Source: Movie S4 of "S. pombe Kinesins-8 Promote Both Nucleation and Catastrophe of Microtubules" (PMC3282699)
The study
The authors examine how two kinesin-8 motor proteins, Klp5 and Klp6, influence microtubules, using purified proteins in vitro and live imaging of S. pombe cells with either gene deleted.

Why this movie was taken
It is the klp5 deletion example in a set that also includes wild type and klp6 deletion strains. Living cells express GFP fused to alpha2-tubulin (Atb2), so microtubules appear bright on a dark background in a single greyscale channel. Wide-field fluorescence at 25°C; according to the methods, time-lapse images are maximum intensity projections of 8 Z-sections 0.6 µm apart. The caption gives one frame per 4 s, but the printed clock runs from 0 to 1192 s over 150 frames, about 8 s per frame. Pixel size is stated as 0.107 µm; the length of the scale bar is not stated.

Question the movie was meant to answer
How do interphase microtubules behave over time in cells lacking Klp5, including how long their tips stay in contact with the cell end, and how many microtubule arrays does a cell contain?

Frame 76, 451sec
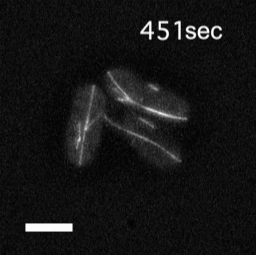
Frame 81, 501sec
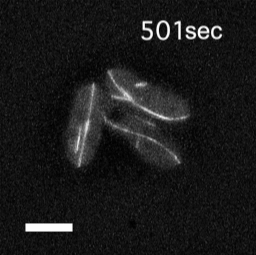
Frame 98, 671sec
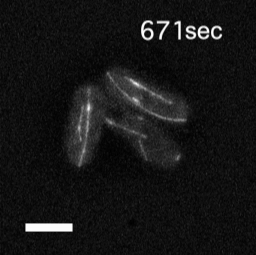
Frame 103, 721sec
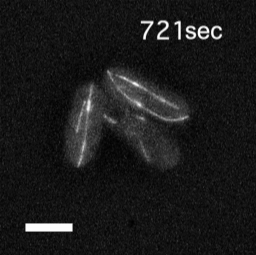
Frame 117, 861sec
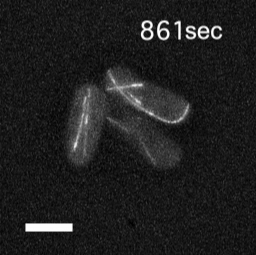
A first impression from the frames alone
One tip stays pinned at almost the same spot for about 590 s while the rest of its array bends, loses its far tip, regrows and breaks. Seen: from 451 to 1042 s the near tip is found at nearly the same corner of the cell end in every sampled frame and does not curl. Meanwhile the far tip withdraws, regrows and curls right round its end, and the near filament changes angle and curvature. Tip loss is seen only at 1062 s. Established: kinesin-8 loss lengthens cortical dwell, but a tip that kept polymerising should bend, slide or push its array back. Inference: this tip may be paused or physically anchored rather than growing, while the opposite tip grows, so 'long dwell' may mix two states. The ends could differ in old/new-end identity or local geometry.

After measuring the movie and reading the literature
Long-pinned microtubule tip probably grows, pushing filament backwards
In one yeast cell lacking the motor Klp5, one microtubule tip stays at the same corner of the cell for about nine and a half minutes while marks along the filament stream away from it, so the tip is probably growing slowly and pushing the filament towards and around the opposite end of the cell, rather than paused.

The test that would settle this, marks followed from the tip itself for the whole contact, succeeds in only one of five periods, and there are no bleach marks or polarity markers. What follows is one array in one klp5 deletion cell.

Seen: one end of a long interphase microtubule array sits at a corner of the cell end in 58 of 58 frames, about 440 to 1012 s, within about 0.4 um and with little drift. Another filament touches the spot at frames 87-89, so the tip may have changed hands once; about 420 s follow without visible replacement. Either figure exceeds the longest klp5 deletion dwell plotted in Figure 7, about 220 s.

The first reader suggested a paused or anchored tip while the far end regrows. Uneven GFP labelling gives natural marks. Measured from the near tip, mid-array marks move away at 6-14 nm/s in four of five windows, from frame 88 to 131, and in frames 118-131 the motion reaches the tip itself at about 15 nm/s. In the other near-tip periods no speed is resolved and one weak peak points the other way. In the kymographs the far end travels with the marks, so its regrowth and curl look like transport.

Inferred: the lodged tip is a plus end that polymerises slowly, well below the 69 nm/s free growth reported elsewhere, pushing the filament across the cell and round the far pole, where it snaps between frames 131 and 132. I put this at 0.85 for the last period and 0.65 for frames 88-131; frames 75-87 are untested. The main rival, at 0.2, is a motor sliding two overlapping filaments apart. It would need about 4 um of overlap, and the lattice nearest the tip is not brighter, although a bright stub further in blurs the test. One broken-off fragment also carries a mark away from its pole, but it pivots as well.

Two of two klp6 deletion movies show lattice streaming. One of two short wild-type contacts shows weak streaming too, so no effect of genotype is claimed.

The source paper reports longer dwell and models slowed growth at cell ends; the passages read do not describe lattice motion or this contact. Pushing by growing tips is established knowledge; the founding paper could not be opened. New here is one unusually long contact with lattice moving away from it: a new case of a known kind. Bleach marks with a plus-end label in klp5 deletion and wild type would decide it.

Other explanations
1. Tip paused or anchored for the whole contact, with growth at the far end (first reader): about 0.10. For: no clear speed beside the tip in 4 of 5 periods. Against: lattice behind the far end moves instead of standing still; tip-side marks move at 118-131.
2. Static near filament with the far filament slid outward by a motor in an overlap, at least before frame 118: about 0.2. For: in 94-103 mid lattice moves at 10.2 nm/s while the near 2-33 px peaks at 1.6 nm/s, and the 32-42 px zone is brighter. Against: near bins nearest the tip are not brighter, and near and mid move together in 118-131.
3. Replacement of the tip filament: about 0.25 for a swap at 87-89; compatible with the best explanation, and it leaves about 420 s.
4. Drift, tracking or repeated-frame artefact: about 0.03. Drift below 1 px, consecutive frames differ, motion is lost on shuffling.
5. Brief loss and regrowth within 10 s: about 0.05, not testable here.

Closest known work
Nearest opened: PMC3282699 (source, opened in passages). Same: longer dwell in klp5 deletion, slowed growth under compression in the model. New here: one contact longer than any klp5 point plotted, with lattice moving away from it.
PMC6216294 (opened in passages): longer dwell without Mcp1; Tea2 stays longer on dwelling plus ends without Klp6 or Mcp1; free growth 69 nm/s. Differs: no lattice streaming during dwell in the passages read. The 6-15 nm/s here is about 5-11 times slower than that free growth.
PMC4154295 (opened in passages): dwell defined as contact between a growing microtubule and the cortex, 0.9 min in wild type, 1.1 min in mtr1 deletion; different gene.
PMC2169469 (Tran 2001, microtubule pushing): could not be opened; that growing tips push arrays back is taken as established knowledge. Curling in klp5/klp6 mutants is recalled, not checked.

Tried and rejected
Went against the reading: near-tip speeds not resolved in 4 of 5 periods, one peak pointing towards the tip; a check near windows 94-103 1.6 nm/s (p 0.03), 76-83 -3.2 nm/s (p 0.05), 92-100 -3.2 nm/s (p 0.09), 108-123 3.2 nm/s with zero speed almost as good (0.43 vs 0.32); a check near windows 92-103, 94-103 and 110-121 nearly stationary (-1.1 to 5.9 nm/s). Crossing filaments and dim lattice probably explain these, but that is inference. Mid lattice at 76-87 not significant. Wild-type cell 2 showed weak streaming (5.4 and 8.0 nm/s). S6 frames 2-13 showed none in 2 of 3 segments; S6 L frames 14-25 may follow a regrowing left tip.
Method failures: first path jumped to a crossing filament, redone; automatic far-edge detection unstable (outliers at 80, 83, 93, 120, 131; slopes 0.1-1.2 px/frame), so far-edge speed is read by eye only; a script failed; S6 scale bar truncated in a check and not measured in a check, so S6 is used for direction only; tip tracker failed at 105-108 and 123-126, checked by eye and tip-zone signal.

